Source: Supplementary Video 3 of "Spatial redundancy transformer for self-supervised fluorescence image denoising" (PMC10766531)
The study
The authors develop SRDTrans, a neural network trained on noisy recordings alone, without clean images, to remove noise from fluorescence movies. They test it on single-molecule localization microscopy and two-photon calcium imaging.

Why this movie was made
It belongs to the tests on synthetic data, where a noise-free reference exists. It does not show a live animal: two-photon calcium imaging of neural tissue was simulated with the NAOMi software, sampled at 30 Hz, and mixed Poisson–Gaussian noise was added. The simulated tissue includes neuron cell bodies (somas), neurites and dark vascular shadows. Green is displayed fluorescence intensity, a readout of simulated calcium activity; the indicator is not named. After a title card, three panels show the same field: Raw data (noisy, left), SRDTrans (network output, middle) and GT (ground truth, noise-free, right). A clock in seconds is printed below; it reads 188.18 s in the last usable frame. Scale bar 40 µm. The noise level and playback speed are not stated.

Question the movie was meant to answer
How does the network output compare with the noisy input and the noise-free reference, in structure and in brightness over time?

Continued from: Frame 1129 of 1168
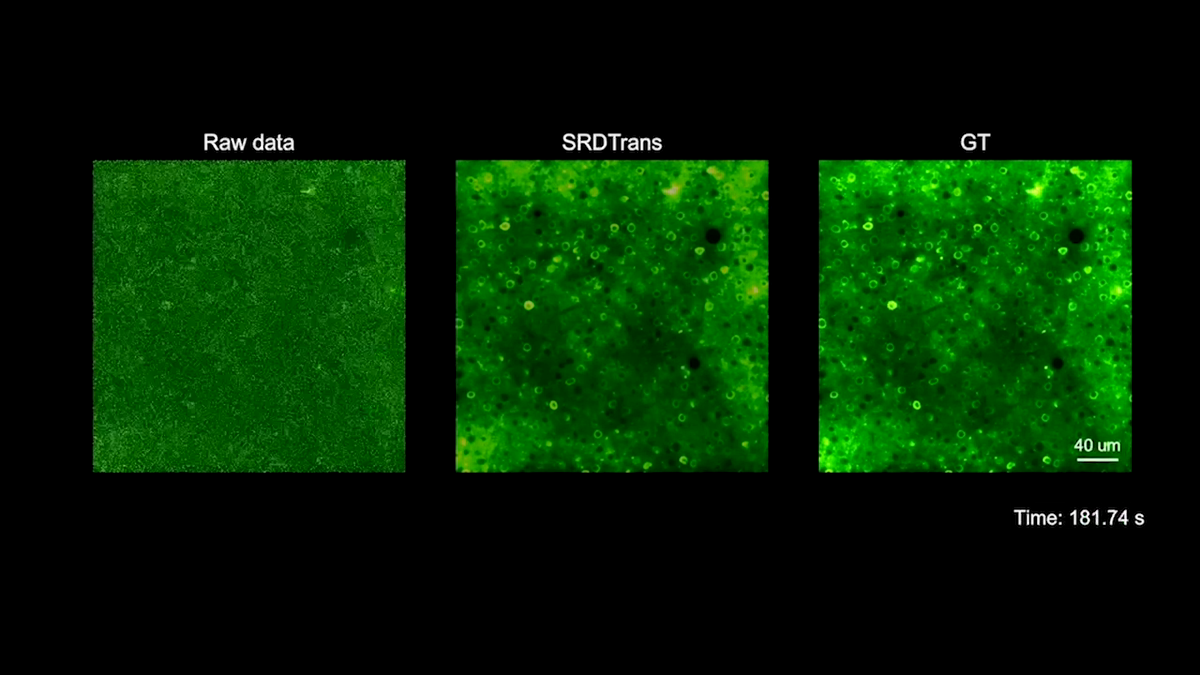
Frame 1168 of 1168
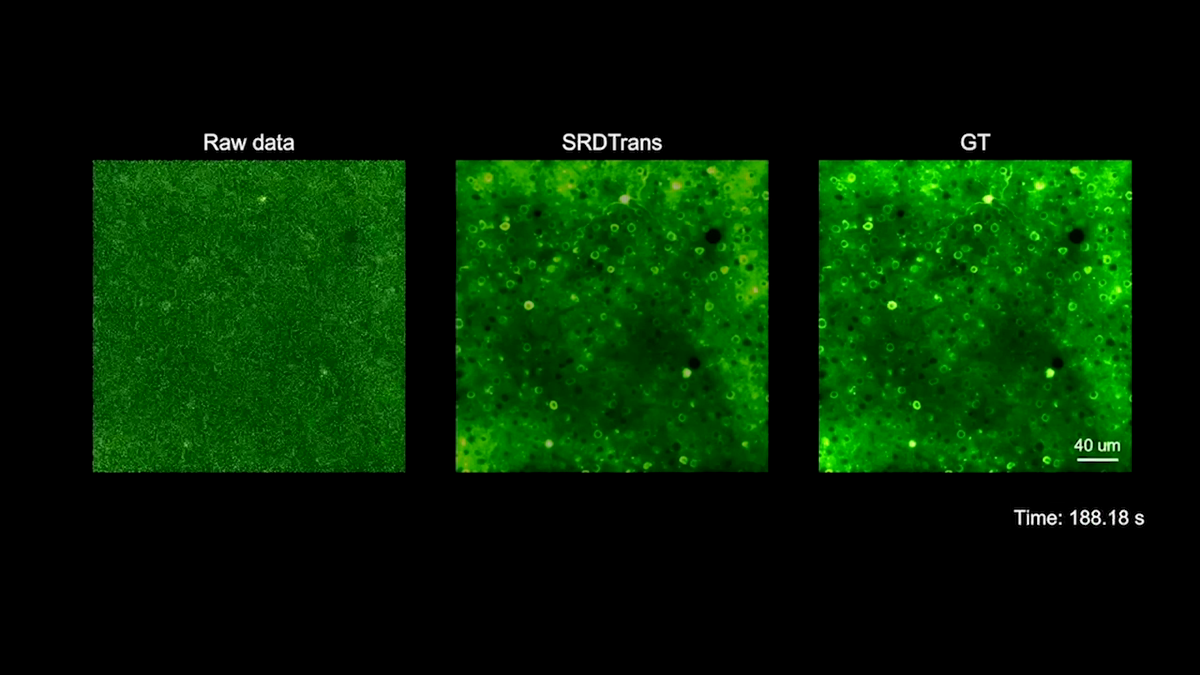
The modelled neurons end the recording with another staggered run of bursts. In the reference, the irregular patch near the top fades by 185.11 s, when the branched top soma, quiet at 183.78 s, flares with its wavy process and arcs, again about 37 s after its last burst. By 188.18 s the soma has dimmed to under two thirds of its peak while the branches keep nearly nine tenths of theirs, so they outlast it as they did at 150.57 s; slower clearance in the branches or display saturation in the soma could explain the difference. A lower-left soma peaks at 186.14 s and has shrunk by 188.18 s. The compact soma beside the old patch follows a similar course, confirming that it is a separate neuron. A blurred glow by the upper-right vessel lasts under 3 s, probably an out-of-focus cell. The soma below the lower-right vessel, last bright at 161.51 s, lights again only at the end.

SRDTrans follows these events and keeps the wavy process, though peaks are duller and branches softer. Raw data catches strong somas and loses the branches. The left-of-centre cell stays bright, favouring high resting signal.

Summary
The system is a NAOMi model of neural tissue: neurons fire, calcium rises in the cytoplasm and an indicator brightens, then the signal falls as calcium is cleared and released by the indicator. Many somas appear as rings around a dark centre, probably a nucleus without indicator. Glowing neuropil surrounds them, and two dark patches fit vessels crossing the plane.

From 7.81 to 9.85 s the fade-in hides most activity, though one soma is already decaying. Afterwards, neurons mostly take turns, several at a steady pace of their own: the central soma and the one beside the upper-right vessel about every 16 s, the branched top neuron every 34–38 s (near 40.8, 74.9, 111.7, 149.2 and 186.0 s), the lower-middle soma about every 43 s. A compact neuron 28 µm from the branched one fires separately, for example near 98 and 140 s, without visible branches. The central soma rises within about a second and halves in about 2 s, as fast entry and slower clearance would predict. Under these bursts the neuropil haze of the whole field swells and sinks together by several percent, highest near 53 s, with lulls such as 21.9, 45.8 and 124.5 s. The left-of-centre soma stays bright throughout.

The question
The movie answers this well for structure and timing, and only partly for amplitude. SRDTrans places somas, rings and vessel shadows where the reference does: in displayed brightness, single frames correlate with the reference at about 0.98, against 0.46 for raw data. Over time, 100 active spots follow the reference with a median correlation of 0.99, against 0.52 for raw, and in the 22 examined for timing no delay showed at the 0.34 s sampling. It also tracks the slow haze and the top neuron's wavy process, which raw data loses. Its flares reach only about 60–90% of the displayed reference height, and its contrast is about 0.9 of the reference for coarse structure but 0.7 for detail near 3 µm. The SRDTrans panel is dimmer overall and its brightest cells stop short of full display range, so part of the duller peaks is probably display; the softer fine processes fit some real smoothing. True fluorescence values and error measures are not shown.

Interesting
First, the haze rises and falls together across distant regions (mean correlation 0.59, near zero after time-shuffling), and active somas are more numerous when it is high. The scale bar and the steady soma do not follow it, so display gain is unlikely. Another study describes NAOMi activity as correlated bursting on a small-world Hawkes network (PMC8699247), but the settings used here are unknown. I am fairly confident of a shared modelled component in the neuropil. For the somas, overlap exceeds chance only modestly, and single peaks such as 137.00 or 161.51 s could still be coincidence. The simulated spike times and connections would decide.

Second, about a fifth of the cells with enough bursts fire far more regularly than random timing would give. A built-in interval per cell would explain why the central and vessel-side somas often seem paired: their lead drifts from 0.3 to 5 s and reverses. Confidence in the regularity is high, in its cause moderate; the model's firing parameters would test it.

Third, the top neuron's branches rise with its soma and slightly outlast it (150.57, 188.18 s). They may be dendrites in which calcium clears more slowly, or the soma's peak may be clipped by the display. Unscaled traces of soma and branch would separate these. The left-of-centre soma varies little over three minutes, so high resting fluorescence seems likelier than sustained firing; its simulated spikes and expression level would decide.

